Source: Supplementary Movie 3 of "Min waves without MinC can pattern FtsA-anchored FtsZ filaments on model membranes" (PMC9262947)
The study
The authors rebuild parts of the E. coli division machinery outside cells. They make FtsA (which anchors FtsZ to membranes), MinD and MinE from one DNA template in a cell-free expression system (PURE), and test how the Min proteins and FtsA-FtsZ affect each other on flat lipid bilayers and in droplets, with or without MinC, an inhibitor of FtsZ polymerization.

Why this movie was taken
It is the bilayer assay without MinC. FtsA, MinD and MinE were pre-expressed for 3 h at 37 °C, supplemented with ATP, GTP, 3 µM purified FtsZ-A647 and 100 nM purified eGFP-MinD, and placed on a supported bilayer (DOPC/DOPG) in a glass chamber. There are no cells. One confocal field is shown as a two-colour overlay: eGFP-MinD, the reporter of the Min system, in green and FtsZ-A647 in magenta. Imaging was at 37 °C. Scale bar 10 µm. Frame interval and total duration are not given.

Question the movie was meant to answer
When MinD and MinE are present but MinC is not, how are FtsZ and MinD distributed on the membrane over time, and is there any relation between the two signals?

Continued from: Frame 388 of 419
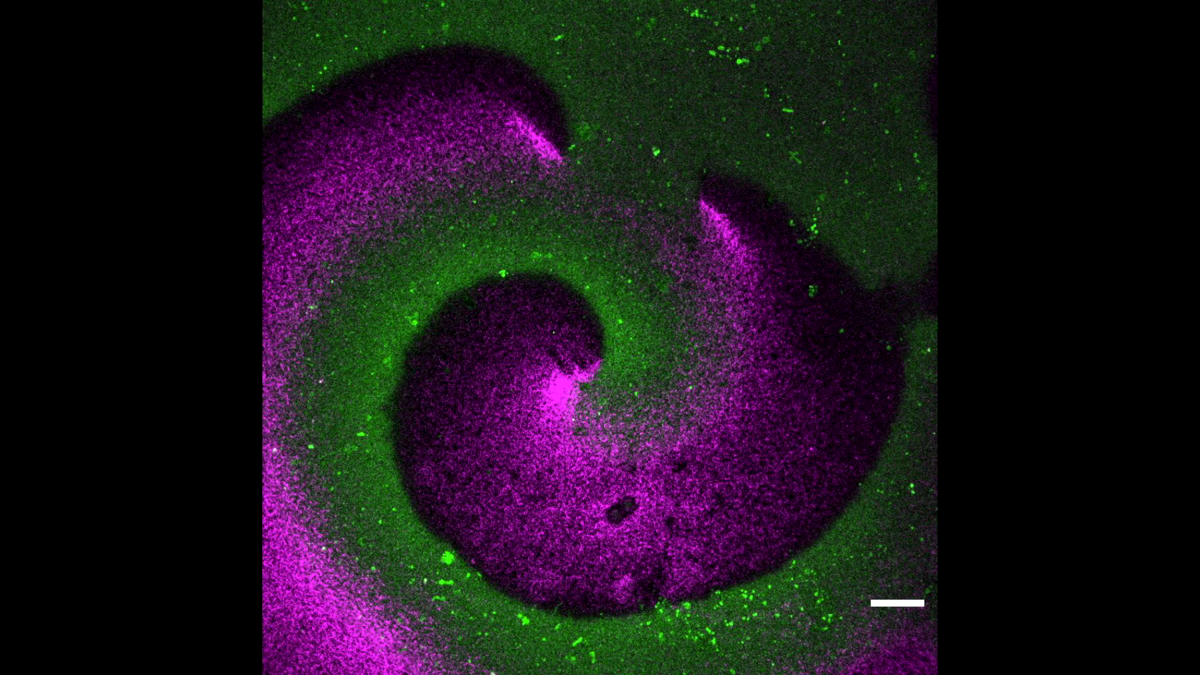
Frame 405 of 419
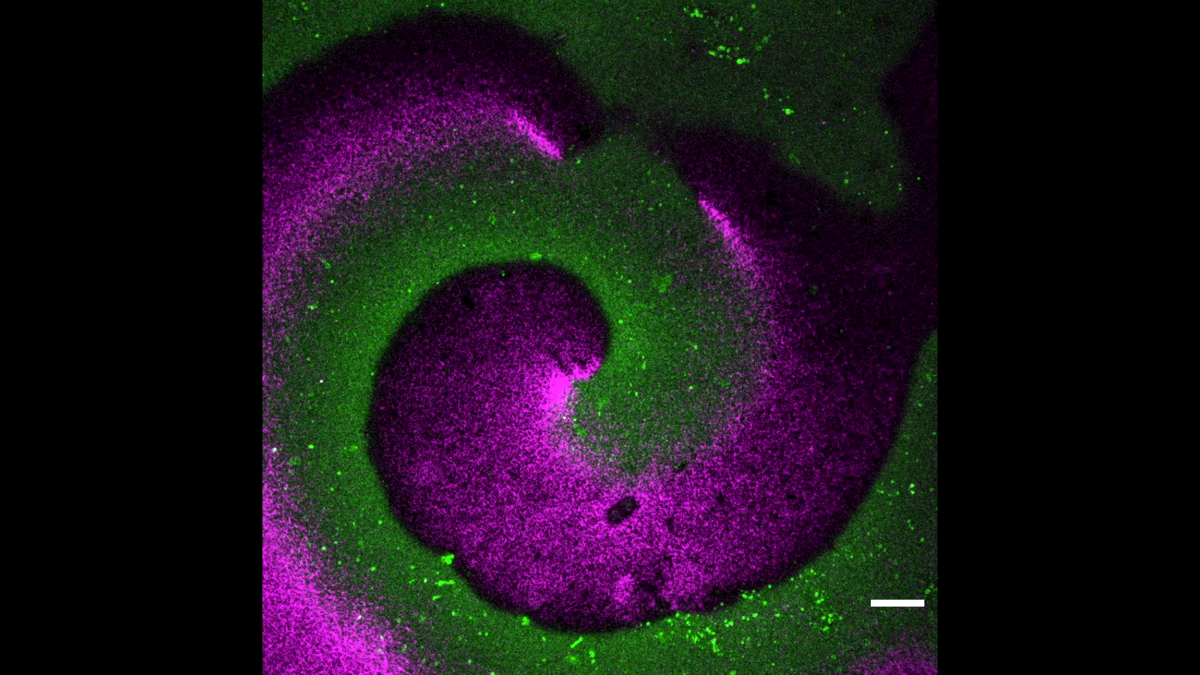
The release edges curling around the former crest's two ends have almost met, nearly severing outer MinD from the inner arm. MinD first brightened between the FtsZ patches, completing the bridge. A narrow MinD-poor link then opened just outside it, as the edge beside the second-core side surged roughly 10 µm. Converging rears fit a counter-rotating pair shedding its outer wave, although near-simultaneous MinE-driven release in this dim membrane probably helped.

The old outer band keeps emptying from the field's edge, leaving a rounded MinD tongue, and FtsZ remains sparse there. The main rear moved only about 2 to 5 µm, snagging on an aggregate that still holds MinD, while others it passed emptied.

MinD's inner front advanced too, sweeping FtsZ from between the patches and thinning it below the core, while FtsZ thickened on membrane vacated earlier. Both patches stay fixed but narrower, so pivots shelter FtsZ only partly.

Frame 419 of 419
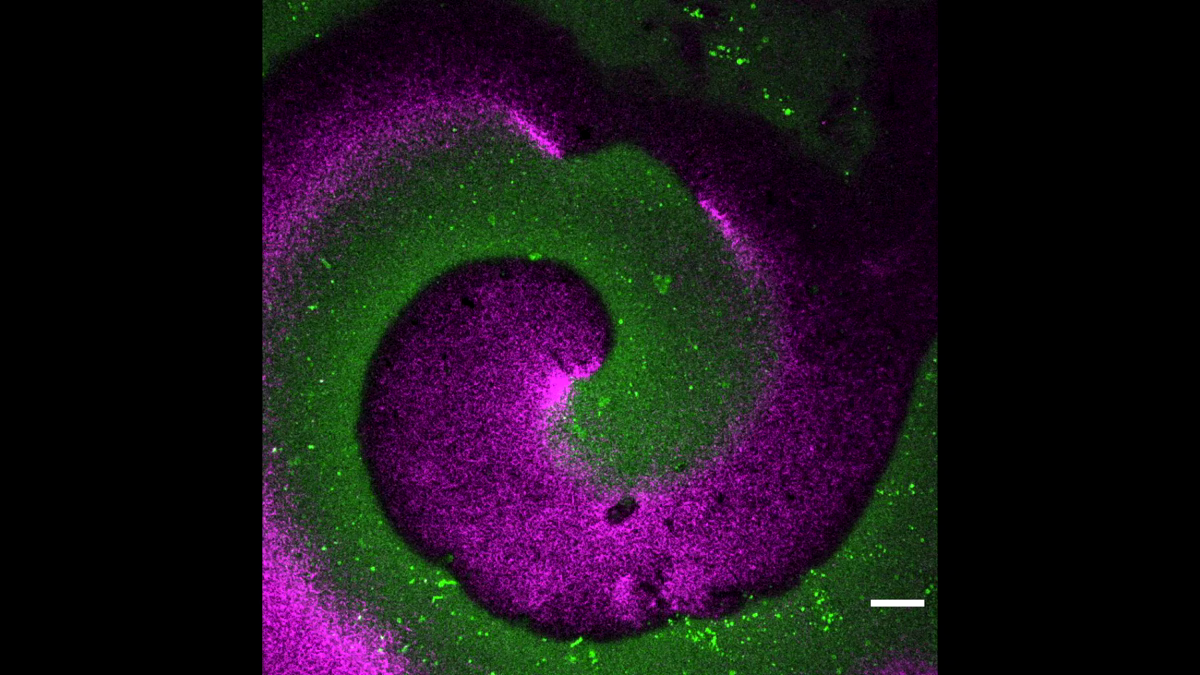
The counter-rotating pair has now shed its outer wave: MinD left the weak link together with nearly 900 µm² of outer membrane, and the two release edges merged into one FtsZ-poor corridor. The inner arm ends in a rounded MinD cap between the two fixed FtsZ patches. That cap has not yet advanced outward, so a renewed cycle there remains unseen. The detached outer MinD is breaking up, with its tongue retreating and ragged holes opening inside it, again fitting near-simultaneous MinE-driven release.

Around the main core the rear moved only about 2 µm, and the aggregate that snagged it lost most of its MinD as the edge passed. The inner front crept about 2 µm toward the dark spot below the core, thinning FtsZ.

Over the movie, FtsZ repeatedly thinned as MinD arrived and rebuilt slowly after it left, so MinDE can pattern FtsA-FtsZ without MinC. Competition for membrane is the likelier cause. FtsZ refills fairly evenly, as if from solution, and stays densest at the spiral's pivot, whereas MinDE transport of a lipid-anchored protein depletes spiral centres (PMC6158289). A smaller transport contribution cannot be excluded.

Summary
ATP-bound MinD binds the bilayer cooperatively, and MinE triggers its release, so the expressed proteins sustain a travelling wave. Unlabelled FtsA tethers FtsZ, which assembles with GTP. From frame 88, MinD forms a spiral with a diffuse advancing front and a sharp rear. It pivots clockwise around a fixed, FtsZ-rich core and makes about 1.7 turns by frame 419; the pattern of frame 88 best recurs at about frame 277, and a given site is usually cleared again after 190 to 205 frames. FtsZ thins as MinD arrives, stays sparse just behind the rear, then rebuilds before the next front. Old MinD bands were cut by frame 174, between frames 260 and 277, and by frame 388; a bridge that closed near frame 397 was parting at 405 and had gone by 419. Broad areas often emptied almost together, and the outer membrane also refilled with MinD almost together (frames 294 to 345). The second cut left an FtsZ crest, along a MinD front that had stalled by frame 243. MinD later displaced its middle (frames 345 to 419), leaving two FtsZ patches that behaved like opposite pivots.

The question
Without MinC, MinD and FtsZ occupy largely complementary membrane zones that travel together: FtsZ is low where MinD is high, with overlap at the diffuse front. Frames 88, 174, 260, 345 and 419 show this clearly, and the same places alternate between the two proteins. The relation is more than a mirror image, because FtsZ lags: after MinD leaves a site, FtsZ regains half its peak in about 35 frames, roughly a sixth of a turn, and keeps rising until MinD returns, so membrane just behind the rear is poor in both. The movie answers the distribution question clearly in one field, but mechanism only partly. Competition for membrane fits best, since in other work MinDE moved a lipid-anchored protein sideways and depleted spiral centres but did not move FtsZ-YFP-MTS filaments laterally (PMC6158289); transport is not excluded. In this study's movie without FtsA but with MinC, FtsZ rides with the Min waves, so the opposite phase seen here probably depends on FtsA anchoring. FtsA is unlabelled, and no control without MinDE is shown. Absolute rates cannot be given.

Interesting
First, FtsZ stays dense at pivots, especially the main core, where it ended brighter than it began, and it kept building at the crest's ends while MinD stayed away. The second core lost its patch once MinD covered it (frames 311 to 345). Pivots may thus shelter FtsZ by rarely receiving MinD, or FtsZ bundles or membrane defects may pin the pivots. In related work, FtsA-FtsZ bundles were less affected by MinDE waves than short filaments were thought to be (PMC6823393). FRAP of FtsZ, and checking whether spirals pin at the same sites without FtsZ, would separate these.

Second, dim, old MinD bands emptied almost in unison (frames 191, 277, 388 and 419). They had probably reached similar MinE-to-MinD ratios, so release needed no fast transport. I am moderately sure. Imaging labelled MinE alongside MinD, and varying MinE dose, would test this.

Third, one aggregate below the core is MinD-rich at frames 88 and 260, but poor in both proteins at 174, 345 and 419, while FtsZ surrounds it. Outer-zone MinD spots also return at the same places each turn. Altered membrane may bind MinD exchangeably yet exclude FtsA-FtsZ, and may trigger early release (cusps near frames 106 and 311). The recurrence is convincing; the cause is a guess. A lipid dye, labelled FtsA and MinD FRAP would test it.

